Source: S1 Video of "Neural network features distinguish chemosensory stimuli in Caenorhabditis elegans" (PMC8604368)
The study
The authors image calcium in more than 50 head neurons of immobilised Caenorhabditis elegans while chemicals are delivered to the nose, and test whether neural activity and the interactions between neurons carry information about the stimulus.

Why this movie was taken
It is the example recording for 2-nonanone, an odorant classed as a repellent from earlier behavioural assays. One young adult (strain ZIM1048, lite-1(ce314); msmIs4) is held in a microfluidic olfactory chip. Neurons express GCaMP (greyscale, brighter when calcium rises); the paper describes such indicators as localised to nuclei. Flow switches between M9 buffer and 2-nonanone in buffer, in seven pulses of 30 s, 1 min or 3 min; a white square at top right marks when the stimulus is present. The dose (10^-2 or 10^-4 % vol/vol) is not stated for this movie. Single panel, Airyscan, 1.09–1.62 volumes per second, 21 min, printed clock in seconds. No scale bar is given.

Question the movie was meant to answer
How does calcium in individual head neurons behave over the session, and is any change related in time to the stimulus being present or absent?

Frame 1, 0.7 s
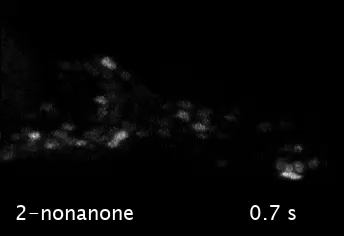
The head nervous system of an immobilised worm is sitting in buffer before the first odour pulse, since no stimulus square is showing. The head ganglia pack sensory neurons, interneurons and motor neurons around the pharynx. Amphid sensory neurons send ciliated endings to the nose, where receptors detect chemicals, and pass signals to interneurons and motor neurons in the nerve ring. In other work, AWB and ASH sense 2-nonanone, with AWB calcium rising on its removal and ASH calcium on its arrival.

Depolarisation opens voltage-gated calcium channels, and GCaMP reports the resulting rise, here mainly as compact spots consistent with nuclei, so synapses and axons are largely unseen and fast signals are probably smoothed. The lite-1 mutation blunts the worm's reaction to the imaging light.

The neurons already differ widely: a few are bright in each ganglion-like group, many are barely above background, and some are probably too dim to see. One frame cannot separate high calcium from strong reporter expression or focal depth, and I cannot name cells from position alone. Immobilised worms also show spontaneous, coordinated brain activity, so the seven pulses will test whether changes follow odour onset or removal, or proceed regardless.

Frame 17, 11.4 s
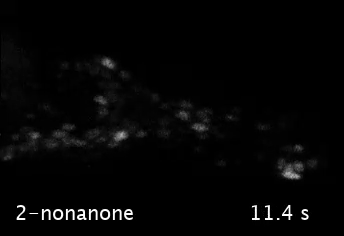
A subset of neurons is losing calcium while the worm is still in buffer, so this change is not a response to 2-nonanone. In the long row along one edge of the head, one of the brightest neurons fades over about ten seconds, and two neighbours dim with it. One member of the bright pair farther along the row fades, while its partner stays bright. Most bright neurons elsewhere, including the isolated cluster at the far end, hold roughly steady. This selectivity argues against bleaching or dimmer illumination as the main cause, although a small focal shift could still contribute.

The fading neurons are probably repolarising: their calcium channels close, and pumps and exchangers clear calcium, with nuclear GCaMP following slowly. They may be leaving an active phase of the spontaneous network activity, or recovering from the start of imaging light, since losing LITE-1 may not remove all light sensing. Either way, the pre-odour baseline is already drifting, so one change during a pulse will not prove an odour response.

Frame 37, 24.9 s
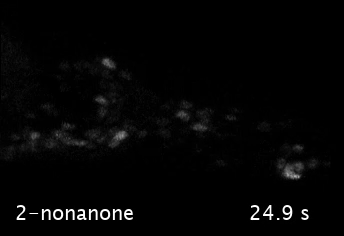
The network is still in buffer, and a small set of row neurons moves against a general, slow dimming. The faded member of the bright pair regains signal between about 14 and 17 s and stays brighter through 24.9 s, and a mid-row neuron that had faded with it recovers over the same few seconds. Cells that fade and recover together have not simply bleached; they have probably depolarised again under shared network drive, with calcium channels reopening, and no odour has yet been given.

Most other neurons lose a further tenth to a fifth of their signal, including the brightest cell across the head, the persistent member of the pair and the bright edge of the far cluster. The dimming affects all groups, while the diffuse haze behind the head stays nearly level, so it probably combines mild bleaching with calcium falling after the start of imaging.

The neuron at the row's outer end dims, partly returns and dims again, so I would not call that a sustained change. The pre-odour baseline therefore carries two components, a shared decline and cell-specific fluctuations, and an odour response must stand out from both.

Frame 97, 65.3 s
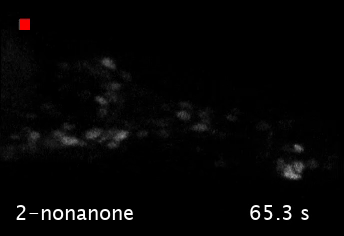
A selective group of neurons gains calcium as the first 2-nonanone pulse begins, both in the main ganglia and at the far cluster. The stimulus square is absent at 59.9 s and present at 62.6 s. By 62.6 s one mid-row neuron and one neuron across the head, barely visible before, are already brighter; by 65.3 s each is nearly threefold above its earlier level, and a second row neuron has more than doubled. The small neuron beside the far cluster and one rounded cell within it are rising steeply too, by more than half. The cluster's brightest edge, the middle group and the brightest cells across the head change little, so a general gain in light or focus is unlikely.

The timing fits odour-evoked depolarisation: receptor activation at the nose probably opens cation channels, and calcium then rises in sensory cells and their partners. ASH calcium rises at 2-nonanone onset in other work (PMC8830790), but I cannot tell sensory cells from interneurons here.

Spontaneous activity remains an alternative. In buffer, a neuron beside the bright pair brightened near 33 s and faded by 38.3 s, but alone, whereas this rise involves at least five cells. Repetition at later pulses is the real test.

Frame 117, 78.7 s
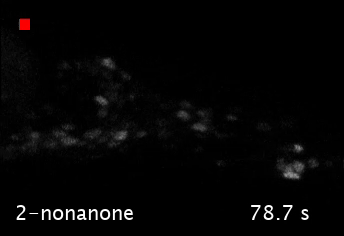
The odour-recruited neurons now separate into two kinds while 2-nonanone is still present. Two neurons in the long row and one across the head lose most of their gain within about 10 s; the latter is nearly back to background by 76 s. The small neuron beside the far cluster and the rounded cell within it instead keep rising to a peak near 70 s, about double their level in buffer, and are still close to it at 78.7 s. Bright reference cells barely change, which argues against bleaching or a focus shift.

The first group reports odour arrival and the second, so far, its continued presence. The quick decline probably reflects repolarisation and calcium clearance, through sensory adaptation or inhibition from other neurons; the slower pair may adapt less or receive lasting drive. One pulse cannot separate these. Because nuclear GCaMP lags, the electrical event in the fast cells was probably shorter still.

A weak neuron on the outer side of the far cluster also becomes slightly brighter by 78.7 s, too modestly to call a delayed response. In the bright pair, one member persists and the other is starting to fade.

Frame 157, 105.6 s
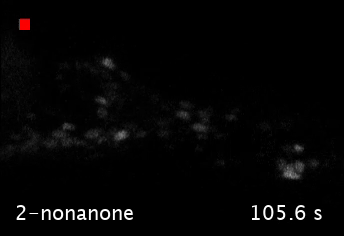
A set of row neurons switches off together while 2-nonanone stays on. The fading member of the bright pair reaches background by about 81 s, the neuron toward the outer end by about 90 s, and a mid-row neuron and a weak cell beyond the row fall with them. These cells were already bright in buffer before the odour, and they drop some 20 to 30 s after it arrived, so they follow neither arrival nor removal closely. They probably share a network state, with common synaptic drive or gap-junction coupling letting them repolarise as a unit; a delayed effect of odour is possible.

The small neuron beside the far cluster is still well above its level in buffer at 105.6 s, but has lost about half of its rise, as slow adaptation would produce. The onset neurons have mostly settled. The pulse has lasted over 40 s, so it is not one of the 30 s pulses.

One small neuron beside the row goes the other way, brightening by more than half between about 90 and 105.6 s, probably through release from inhibition or spontaneous drive. The row's persistently bright neuron and most of the far cluster hold, so bleaching cannot explain these differences. Odour removal is the next test for off-responding cells.

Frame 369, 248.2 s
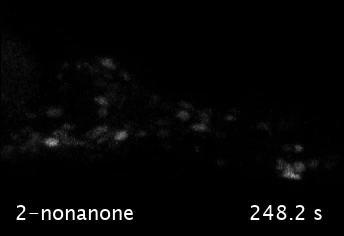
A different set of neurons gains calcium once 2-nonanone is gone. The stimulus square is present at 237.5 s and absent at 240.2 s, so this was a 3 min pulse. Between about 243 and 246 s, one neuron in the long row, a second cell beyond it and a small row neuron lying nearer the inner end all brighten steeply from low levels. By 248.2 s the first is about fourfold brighter and among the brightest cells in the head. The bright inner-end neuron adds a slight rise.

These cells stayed dim throughout the odour, apart from a weak, brief rise near the first near 154 s. Their timing fits an off response: in other work AWB is suppressed by 2-nonanone and activated by its removal (PMC8830790), though interneurons released from inhibition could look the same.

The small neuron beside the far cluster does the reverse. It declined slowly to about a fifth of its peak gain by the end of the pulse and returns to its level in buffer within about 15 s of removal, so it carried odour presence for 3 min despite adapting. The small neuron beside the row had dimmed by 129.8 s, making its rise brief, and an outer-end row cell was active from about 200 to 235 s, probably spontaneously.

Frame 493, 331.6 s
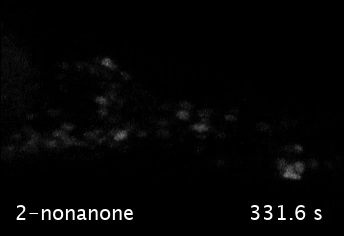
The off neurons return toward baseline in buffer, each at its own pace. The small row neuron nearer the inner end loses most of its signal by about 262 s, and the cell beyond the row sinks nearly as fast. The strongest row neuron peaks near 251 s, loses more than half of its gain by 275.1 s, and declines slowly until it merges with its dim neighbours by 331.6 s. The row's persistently bright neuron and most of the far cluster hold, so bleaching or defocus is an unlikely main cause.

The onset cells shed their calcium within seconds, so slow GCaMP alone probably does not explain this long decay. The strongest neuron may have stayed partly depolarised, through slow adaptation or sustained network drive, or may clear calcium slowly.

The network is not wholly silent. Between about 286 and 300 s, several weak cells flash in quick succession: one between the row and the group across the head and one in that group, then one beside the inner-end neuron and one at the row's outer end. No odour switch accompanies this, so it is probably spontaneous activity passing through connected neurons. It involves other cells than the off burst, which makes chance less likely as the source of the off burst, but the next removal must show whether the same cells respond.

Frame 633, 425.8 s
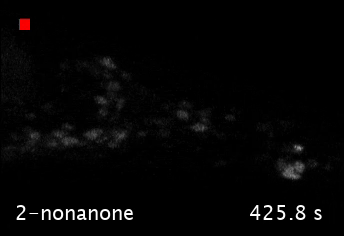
Two things happen nearly together as 2-nonanone returns between 417.8 and 420.5 s. First, the row neurons that went quiet during the first pulse switch back on: the one toward the outer end starts rising near 415 s, as does a weak cell across the head, a few seconds before the stimulus square appears. The row's persistently bright neuron had fluctuated in buffer and drops sharply between about 402 and 418 s. This looks like a spontaneous change of network state that happens to precede the odour.

Second, by 423 to 426 s, the onset cells respond again. One neuron across the head and two mid-row neurons reach about double or more, and the small neuron beside the far cluster doubles together with the rounded cell in it. The middle group changes little, so refocusing is an unlikely main cause. A thin curved process near the far cluster also lights briefly, probably a neurite of an onset cell.

I take the square as the stimulus marker, although it is not in the corner the background describes. Return of the same positions strengthens the case for an onset response, probably sensory depolarisation spreading to partners. Two coincidences do not exclude a reaction to the flow switch.

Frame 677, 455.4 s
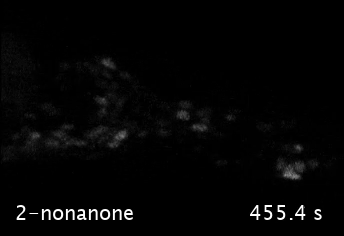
The onset neurons let their calcium fall while 2-nonanone is still present, as in the first pulse. The neuron across the head and the two mid-row neurons lose most of their gain within 10 to 20 s. The small neuron beside the far cluster and the rounded cell within it stay raised for the whole pulse, then fall within a few seconds once the odour leaves between 447.4 and 450.1 s. The pulse was 30 s, and these two cells follow it closely, whereas the fast cells mark its start, probably cut short by adaptation or inhibition.

Removal again recruits a cell. By 455.4 s the small row neuron that fired after the 3 min pulse has risen from near background to about three to four times its level, and the bright inner-end neuron has gained about half again. The same position responding to a second removal supports a true off response. The strongest off neuron of the first removal has not clearly risen yet, about 6 s after the odour left.

The row set that switched on before the pulse stays on, with the smaller member of the bright pair still climbing early in the odour and unaffected by removal. That independence fits a network state rather than an odour signal.

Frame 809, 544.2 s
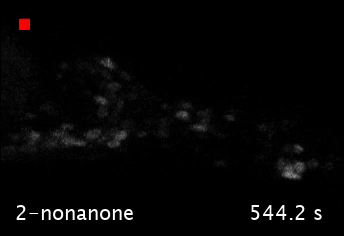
The head network now repeats both onset and off responses across two more 2-nonanone arrivals, which makes spontaneous bursting a weak explanation. The odour is on from about 480 to 510 s, a 30 s pulse, and returns by 541.6 s. At each arrival the neuron across the head and two mid-row neurons begin a brief rise, and at 485 s the small neuron beside the far cluster jumps too, staying raised until removal.

The strongest off neuron also responds. It climbs from about 461 s, some 10 s after the previous removal, to nearly double its odour level, sinks as soon as odour returns, climbs again after 512 s, and is falling once more at 544.2 s. The cell beyond the row follows it. This is the pattern expected of a cell that odour suppresses and removal releases, as reported for AWB (PMC8830790). The gain is far smaller than after 3 min of odour.

The small row neuron nearer the inner end fires sharply about 3 to 5 s after the 510 s removal, and the bright inner-end neuron rises by about half with it. The two off cells thus differ in speed. Flow switching could still contribute mechanically, but opposite changes in neighbouring cells rule out a simple focus shift.

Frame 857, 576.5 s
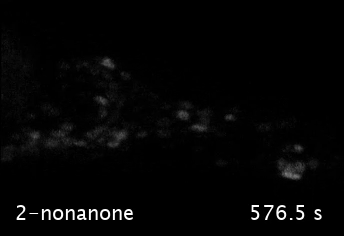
The onset neurons again let their calcium fall while 2-nonanone is still present. The neuron across the head is near background by about 555 s and the two mid-row neurons decline more slowly. Sensory adaptation or inhibitory feedback probably ends these transients before odour leaves, between 568.5 and 571.2 s, after a 30 s pulse.

The small neuron beside the far cluster and its partner within the cluster hold a nearly level plateau through the odour and fall within a few seconds of removal. The strongest off neuron does the opposite, lying at its lowest level through the odour and beginning to rise by 576.5 s. The small row neuron nearer the inner end has already fired, reaching about three times its level by 574 s before starting to fade. Removal after a short exposure thus recruits the same off cells as removal after 3 min.

The bright inner-end neuron sinks steadily in the odour and partly recovers at removal, consistent with some off-type input, although it also drifts without odour. An isolated neuron between the middle group and the far cluster brightens by about half from 571 s, which could be spontaneous.

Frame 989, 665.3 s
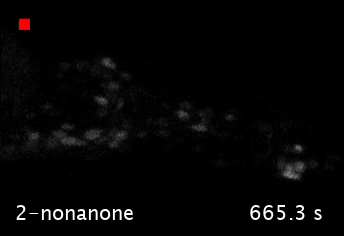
The network stays active through the buffer interval before the onset neurons fire again as 2-nonanone returns between 659.9 and 662.6 s, by my count the fifth pulse. After the last removal the strongest off neuron roughly doubles by about 585 to 590 s, then drifts down over the next minute; the cell beyond the row follows more weakly. The slow return resembles the first off response at a smaller scale.

From about 595 to 640 s, several weak cells around the inner end of the row and one across the head flicker up and down while the co-active row set stays on. Nothing changes in the stimulus, so this is probably spontaneous network activity. Most of it subsides by about 650 s. The isolated neuron's rise peaks near 579 s and fades over the following half minute.

By 665.3 s the neuron across the head and two mid-row neurons have again roughly doubled, and the small neuron beside the far cluster rises together with the rounded cell inside it. The off neuron drops a little further. The recruitment stands out in identity and timing from the preceding flicker, so chance bursting is hard to defend, though a mechanical reaction to the flow switch remains possible.

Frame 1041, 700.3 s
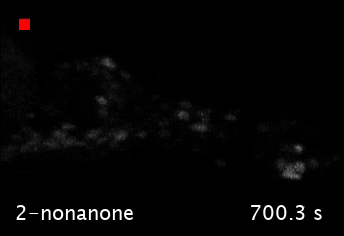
Two different declines overlap while 2-nonanone stays on. The onset neurons lose calcium first: the recruited neuron across the head is close to background by about 680 s and the two mid-row neurons settle over a similar time, repeating earlier pulses. Adaptation of the sensory cells or inhibitory feedback probably repolarises them.

The co-active row set then switches off. The smaller member of the bright pair, the neuron toward the outer end, a mid-row neuron and the weak cell beyond the row all fall to near their resting level between about 676 and 695 s. These cells were on well before the odour, and they also fell about 20 to 30 s into the first pulse. They stayed on through the three 30 s pulses between, so odour may bias this switch without fixing it.

The small neuron beside the far cluster peaks near 673 s and has lost nearly half of its gain by 700.3 s, consistent with slow adaptation. The off neuron stays low. The brightest cell across the head and the middle group hold, which argues against bleaching or defocus. The odour has now lasted nearly 40 s, so this is not a 30 s pulse.

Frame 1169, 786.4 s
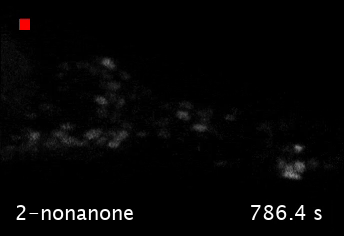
The head network answers odour removal, then changes state shortly before a sixth 2-nonanone pulse. The odour leaves between 719.1 and 721.8 s, a 1 min pulse. The small row neuron nearer the inner end fires to about three times its level by about 725 s, and the strongest off neuron nearly doubles by about 743 s before sinking back by 765 to 780 s. The cell beyond the row and the bright inner-end neuron add smaller rises. All resemble the off responses after 30 s pulses and remain well below that after 3 min.

The small neuron beside the far cluster declines slowly to the end of the pulse, by then with only a small excess left, and drops to its buffer level within about 8 s of removal.

From about 768 s the co-active row set switches back on, with a cell across the head joining near 776 s. The stimulus square is still absent at 778.3 s and present at 781 s, so this began about 10 s too early to be odour-evoked. The true onset cells, two in mid-row and one across the head, rise only afterwards, by 783 to 786 s, as do the small neuron beside the far cluster and its partner. Spontaneous state and sensory response are therefore separable in this worm.

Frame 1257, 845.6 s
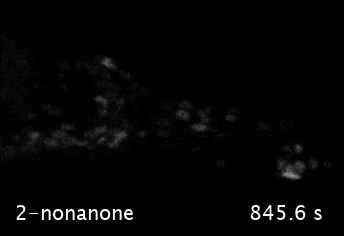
The onset neurons again let their calcium fall while 2-nonanone is still present. The recruited cell across the head has lost most of its gain within about 15 s and the two mid-row neurons soon after. The odour leaves between 837.5 and 840.2 s, a 1 min pulse, so adaptation or inhibition probably ends these transients well before removal.

The small neuron beside the far cluster and the rounded cell inside it outlast them, sagging slowly through the pulse. After removal the small neuron reaches its buffer level by 845.6 s. The middle group holds and the cluster's brightest edge has gained slightly, which argues against bleaching or defocus and suggests slower adaptation or lasting synaptic drive in this pair.

Removal triggers the off cells once more. The small row neuron nearer the inner end jumps to about four times its level between 843 and 845.6 s, and the strongest off neuron is just beginning to climb, again later than the small one.

The co-active row set remains on throughout. Near the end of the pulse, a small neuron beside the inner end of the row roughly doubles, peaking around 835 s with odour still present, and a weak cell across the head rises with it. This is probably network activity unrelated to the switch.

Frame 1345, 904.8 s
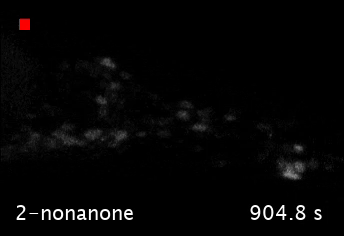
The strongest off neuron completes its response in buffer and is then suppressed as 2-nonanone returns between 899.4 and 902.1 s, by my count the seventh and last pulse. It reaches about twice its odour level near 862 s, falls slowly to roughly one and a half times by 899 s, and drops to its odour level by 904.8 s. A 1 min exposure thus gives an off response slightly larger than the 30 s pulses did, and well below that after 3 min.

The buffer interval is not quiet. The small neuron beside the row's inner end has a second rise near 856 s and fades by 889 s, and a weak cell across the head falls and then flickers up near 894 s, just before the odour.

By 904.8 s the onset neurons respond together: the one across the head more than doubles, two mid-row neurons rise, and the small neuron beside the far cluster climbs with the rounded cell in it. The co-active row set dips at this arrival instead of rising, which separates it from the onset cells, perhaps through brief inhibition. Seven recruitments of the same onset positions leave chance bursting unlikely, though not a reaction to the flow switch.

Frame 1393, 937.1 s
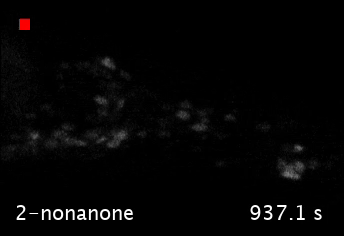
The onset neurons again lose calcium while 2-nonanone stays on. In the group across the head, the recruited neuron is still visible at 910.2 s but has sunk to near background by 915.6 s, and the two mid-row neurons fade over about 20 s. Rise and early decay have now followed all seven odour arrivals, which fits adaptation or inhibitory feedback better than loss of stimulus.

Other cells become active in turn. A cell across the head and one beside the inner-end row neuron brighten by about 915 to 924 s, fall back by 929 s, and the former returns by 937.1 s together with a small row neuron near the inner end. The co-active row set recovers from its dip at odour arrival. These changes do not repeat at other pulses with the same timing, so they are probably spontaneous network activity.

The small neuron beside the far cluster peaks near 910 s at about twice its buffer level and has lost about half of that gain by 937.1 s, as has its partner within the cluster. They outlast the onset cells but adapt. The off neuron stays at its lowest level. The odour has lasted at least 35 s, so this is not a 30 s pulse, and a long exposure would test whether removal again gives the larger off response.

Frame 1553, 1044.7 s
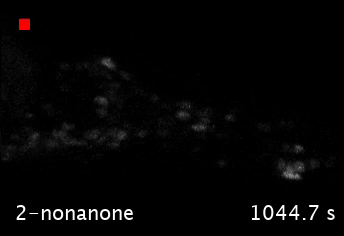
The head network stays active during the long 2-nonanone exposure, in cells that do not follow the odour. A small neuron beside the inner end of the row brightens to about twice its resting level near 940 to 950 s, falls back by 967 s, rises again near 1000 s and fades by 1042 s. A weak cell across the head and another beside the inner-end neuron are raised over similar periods and quieten by about 1042 s. Two waves under an unchanging stimulus are probably spontaneous, carried by shared synaptic drive. The co-active row set stays on, with shallow dips.

The small neuron beside the far cluster keeps adapting. It loses most of its remaining gain by about 1015 s, then regains a little, and still lies above its buffer level at 1044.7 s, while the rounded cell in the cluster follows a similar course. That partial return argues against bleaching as the cause. The onset cells stay near baseline and the off neuron stays low, as suppression by odour would predict.

The isolated neuron between the middle group and the far cluster rises modestly around 1007 to 1018 s and fades by about 1040 s, with no stimulus change. The odour has now lasted over 140 s, which makes this a 3 min pulse and sets up the test of the off cells.

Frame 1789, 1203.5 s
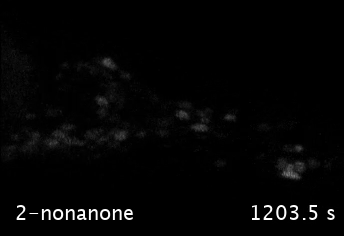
A strong off response follows the second 3 min pulse. 2-nonanone leaves between 1079.7 and 1082.4 s. By 1085 s the small row neuron nearer the inner end has fired, the cell beyond the row has emerged and the strongest off neuron is rising, reaching about three times its odour level near 1096 s. The same three positions responded after the first 3 min pulse. This rise is somewhat smaller than that one, yet well above the roughly twofold rises after 30 s and 1 min, so the strongest neuron's off response appears graded with exposure.

Prolonged odour probably holds an off-type sensory cell, or an interneuron it feeds, suppressed for longer, and release then drives larger calcium entry. In AWC, off responses grow with odour duration (PMC3426523). The neuron loses more than half of its gain by about 1120 s, then sinks slowly through 1203.5 s.

The co-active row set switches off at about the same moment, falling to its resting level between 1080 and 1095 s. It had not done so at earlier removals, so odour may have triggered the switch or merely coincided with it. The small neuron beside the far cluster returns to its buffer level within about 10 s. The isolated neuron nearer the middle group brightens gradually from about 1165 s.

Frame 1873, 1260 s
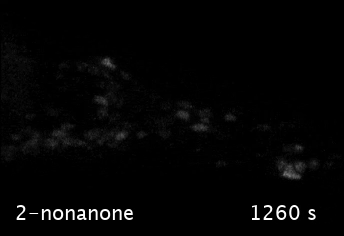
The odour-related cells stay quiet in buffer to the end of the recording, with no stimulus square and no new off or onset event. The row neuron that fired strongly after the second 3 min pulse lies among its dim neighbours, slightly above its odour level, so its off response has essentially run its course. The co-active row set also remains off, as it did for several minutes earlier in the session.

One cell is still active. The isolated neuron between the middle group and the far cluster climbs to nearly twice its usual level near 1222 s, then drops by about a third within 10 s and settles. Nothing changed in the stimulus for over two minutes beforehand, so this is probably spontaneous firing. The small neuron beside the far cluster changes little and the cluster's brightest edge is level, so the event is not defocus.

The calm of the odour-related cells over almost 180 s after removal strengthens the link between their larger changes and the stimulus: brief rises at arrival, a longer response in two far-cluster cells, and off responses at removal. One worm without a buffer-to-buffer switch cannot exclude a mechanical contribution, or identify the cells.

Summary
Amphid sensory neurons detect odour at the nose and pass signals to interneurons and motor neurons. GCaMP, mostly in nuclei, reports the calcium that enters during depolarisation. Before odour, most cells dimmed slowly, and a set of row neurons faded faster.

Seven 2-nonanone pulses followed, at about 60–240, 419–449, 480–510, 540–570, 660–720, 780–840 and 900–1080 s. At each arrival, two mid-row neurons and one across the head gained calcium within about 6 s and lost most of it before odour left. A small neuron beside the far cluster and a rounded cell within it responded to all seven, including the first, stayed raised through the 30 s pulses, adapted slowly in longer ones and fell at removal.

At each removal, a small row neuron nearer the inner end fired to about three to five times its level. A second row neuron, with a weaker cell beyond the row, rose later: about fourfold and threefold after the two 3 min pulses, about twofold after shorter ones. When odour came back during that rise, it fell.

A further row set switched on and off together, on until about 80 s, from about 415 to 690 s and from about 768 to 1080 s.

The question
This movie answers the question largely: calcium changes in time with odour, but in a minority of neurons and in different ways. Onset transients and prolonged rises recur at seven of seven arrivals, and off responses at seven of seven removals. Other changes do not follow the stimulus: the early fading, the solitary rise near 33 s, flashes at 286–300 s, waves near 940 and 1000 s, and a rise near 1222 s. The co-active set rose before odour at about 415 and 768 s, so it should not be counted as an onset response. Shared timing does not prove chemical sensing: in related work ON and OFF neurons also responded, more weakly, to buffer-to-buffer switches (PMC13661047), and some cells in other worms given benzaldehyde or NaCl on this schedule also change at each switch. One worm without a buffer control cannot exclude a flow response, and cell identities are unknown.

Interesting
1. The two off cells encode removal differently. The small one fires briefly after any exposure, whereas the slower row neuron gives a much larger response after 3 min. AWB is suppressed by 2-nonanone and activated by its removal (PMC8830790), and AWC off responses grow with odour duration (PMC3426523). Confidence is high that off responses recur, moderate that duration sets their size, with only two long pulses. Test: randomise durations from 10 s to 5 min, with buffer-to-buffer controls, in worms with labelled AWB.

2. Onset neurons decay within seconds to tens of seconds, whereas the two far-cluster cells outlast them. The network may carry odour arrival and continued presence in separate cells. Confidence is high for the difference, low for its cause. Test: identify cells with NeuroPAL and repeat in *unc-13* mutants, which lack most synaptic transmission, to separate intrinsic from network drive.

3. The co-active row set, whose members correlate at 0.85 or more after the first minute, behaves like a two-state network. It twice switched off 20 to 30 s into odour and once at removal, but twice switched on before odour. It may be part of the forward or backward command network, whose switching dominates such recordings (PMC13661047), with odour biasing the switch. Its early fading probably belongs to the same behaviour, though a reaction to imaging light is possible. Confidence is high for the co-activity, low for identity and odour bias. Test: record the same labelled cells for 20 min in buffer alone and compare switching rates with and without odour.

